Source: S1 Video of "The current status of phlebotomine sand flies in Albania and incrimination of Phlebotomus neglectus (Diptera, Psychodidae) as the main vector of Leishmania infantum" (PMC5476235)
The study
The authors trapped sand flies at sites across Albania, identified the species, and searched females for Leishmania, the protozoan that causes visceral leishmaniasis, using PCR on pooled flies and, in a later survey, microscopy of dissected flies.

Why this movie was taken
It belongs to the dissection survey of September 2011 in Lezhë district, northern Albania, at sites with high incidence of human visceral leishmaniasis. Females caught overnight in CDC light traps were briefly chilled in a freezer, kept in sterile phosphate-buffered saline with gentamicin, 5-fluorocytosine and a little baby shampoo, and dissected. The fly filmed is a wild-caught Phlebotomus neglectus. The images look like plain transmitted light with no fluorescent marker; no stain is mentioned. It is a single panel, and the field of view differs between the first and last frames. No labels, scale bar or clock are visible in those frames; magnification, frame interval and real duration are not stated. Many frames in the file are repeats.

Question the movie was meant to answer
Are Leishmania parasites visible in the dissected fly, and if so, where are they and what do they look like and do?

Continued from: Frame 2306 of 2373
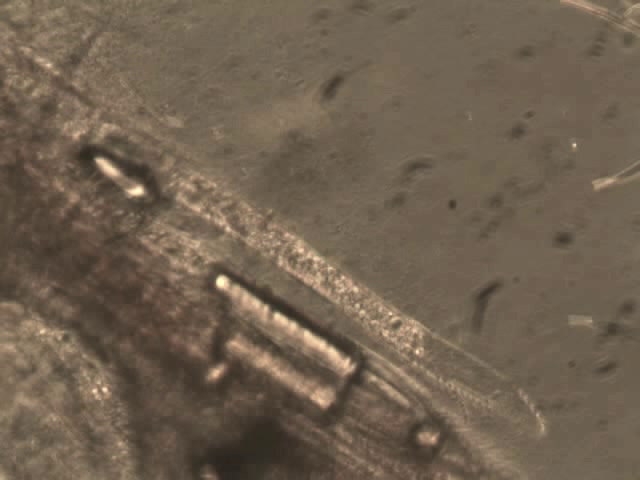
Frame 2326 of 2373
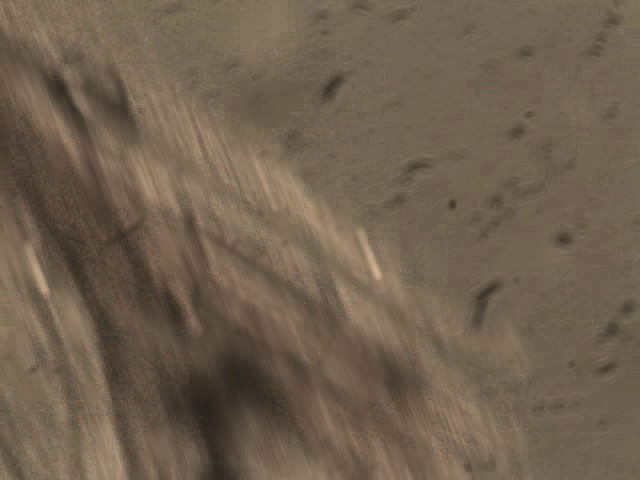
The fly's tissue is still inert: focus passes through it, and then the whole preparation is dragged across the field. The spheres in the tubule sharpen into separate refractile droplets of mixed size and blur again in place, so they behave like stored granules and not moving cells.

The deeper plane shows the flat-ended pocket closed by thin, curved menisci, which supports trapped gas or fluid, with dark longitudinal strands converging toward one end. Fine, slanted, tooth-like projections line its edge. Hairs or pleats of cuticle would fit this better than tracheal ridges, whether in the lining that foregut and hindgut have or on a hardened external part, although folded body wall is possible.

The tissue then smears into parallel streaks, too uniformly for contraction. The dark optical bodies stay sharp and fixed while the hollow fragments leave with the preparation, so the fragments are real debris. This interval adds nothing on *Leishmania* motility or location.

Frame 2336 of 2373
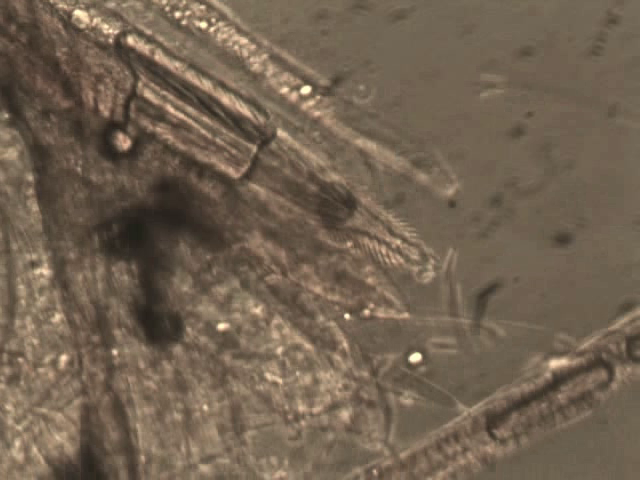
The fly's tissue is still inert. The slide slows and then nearly stops as focus sharpens, revealing the free end of the strand bundle that could have been gut wall or cuticle. The bundle tapers to a point in open saline, with rows of fine, regular teeth on its edges near the tip. Hardened cuticle makes such teeth, and sand fly mouthparts carry them for cutting skin. I therefore now favour mouthparts over gut wall or lining, with gas trapped between stylets or in a channel, and the fan of strands behind them as head muscle, although terminalia are possible. The sphere-filled tube also ends in a tapering, pale tip, so a cuticular appendage such as a palp rivals the Malpighian tubule. A ringed cylinder entering nearby also holds an elongated gas pocket, so such pockets need not mark gut.

The broad granular mass below shows fine curved and wavy contours. *Leishmania* could be among them, but motion and refocusing prevent a swimming test, and nearness to possible mouthparts does not show parasites inside them.

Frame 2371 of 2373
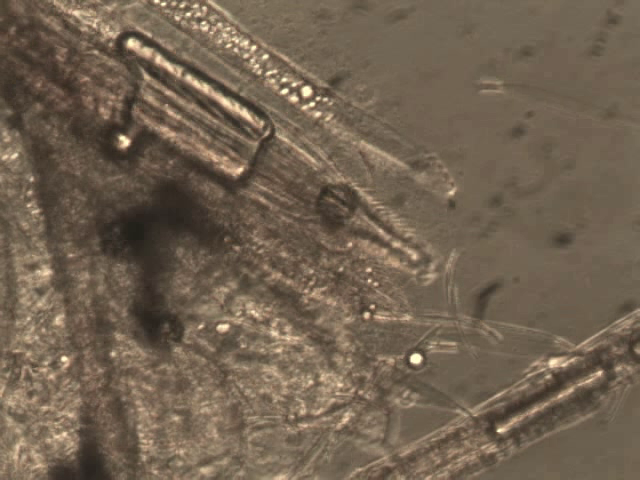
The fly's tissue stays inert to the end. Focus passes one way and back, then through to another layer, while the gas pockets, bristles and organ margins keep their positions, so the new detail is depth. In that layer a narrow, dark-edged channel runs from a small round pocket, which had looked like a dark smudge, toward the toothed tip. A canal along a cuticular stylet, with gas trapped where it widens, would look like this. That supports mouthparts, which pass saliva and blood through such canals, though terminalia remain possible. The sphere-filled tube's droplets sharpen in place within a clear sleeve reaching the tip, favouring a palp or other appendage over a Malpighian tubule.

The granular mass shows fine short contours, but refocusing again prevents a swimming test. The case for *Leishmania* therefore still rests on the earlier slender bodies that rearranged beside motionless organs: probable promastigotes, with flagella, species and original site in the gut unresolved.

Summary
The system is a dissected female *Phlebotomus neglectus* and the flagellates she may carry. In infected flies, other work shows *Leishmania* promastigotes multiplying in the midgut, attaching to its wall and moving forward to the stomodeal valve for transmission. Real time is unknown, so I give frame numbers.

In frames 1–626 the fly's bristled body tissue, with probable tracheae and lipid droplets, stayed inert, except for a few small droplets at its torn edge; small flecks changed in the saline. From frame 631 many slender bodies crowded between a granular tube, probably a Malpighian tubule, and a membrane-like line. Through frames 631–1231 they rearranged at varied angles, faster than a steady slow creep of the fluid along the channel. Around frame 1289 fluid streamed past nearly still organs, and around 1301 the whole preparation slid. Streaming recurred, and by frame 1489 the view had moved to two converging tubes, one of which was swung aside, probably by the current. Similar bodies reshuffled in a slow circulation around them until frame 1836. From frame 1841 another region showed trapped gas and a droplet-filled tube, and by frames 2336–2371 a toothed tip suggested mouthparts. No organ visibly contracted; most later changes were refocusing or displacement.

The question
The movie answers partly. Probable promastigotes are visible as numerous short, slender bodies that keep changing position and angle beside motionless organs, best in frames 631–1231 and again in 1521–1836. After allowing for the drift, sparse bodies largely lose their pattern within about 30–50 frames while the tubules keep theirs, so active swimming is the best explanation. Fluid creep, bursts of flow, focus and video compression limit it. The wavy patch inside the tissue at frames 2286–2301 came back unchanged when focus returned, so it gives no support and is probably fixed tissue.

Most bodies appear in fluid around probable Malpighian tubules, which suggests spillage during dissection. The movie shows neither an identified midgut nor a stomodeal valve, so it cannot place an established infection. No flagellum is resolved, and motile bacteria remain possible. Other flagellates do too: a wild sand fly with hindgut flagellates in Pakistan carried a *Trypanosoma* [PMC2845124], and a reptile *Leishmania* filled the Malpighian tubules of experimentally infected flies [PMC8622532]. Appearance alone cannot identify the species.

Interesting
First, the putative parasites are unevenly spread: dense beside the tubules in frames 631–1836, sparse in the saline in frames 1841–2141. Beside the two tubes the dense crowd also reshuffled more slowly than the sparse bodies. This could mark where the gut tore, crowding or a sticky matrix, or a true regional concentration. I am moderately sure of the unevenness and unsure of its cause. Separating gut segments before opening them, then counting and PCR-typing each, would test it.

Second, the toothed tip at frames 2336–2371 contains a narrow, apparently gas-filled channel. If it is a stylet, air may have entered its food or salivary canal during dissection. I am moderately confident of mouthparts and less so of the canal. Comparison with mounted mouthparts, and scanning electron microscopy, would settle it.

Third, refractile spheres of mixed size stay in place inside a tapering sleeve (frames 1841–2371). If it is a palp, they could be lipid stores in appendage tissue or post-mortem droplets. I am fairly sure they are not parasites, but unsure of their content. A neutral-lipid dye in fresh and chilled flies would distinguish these.

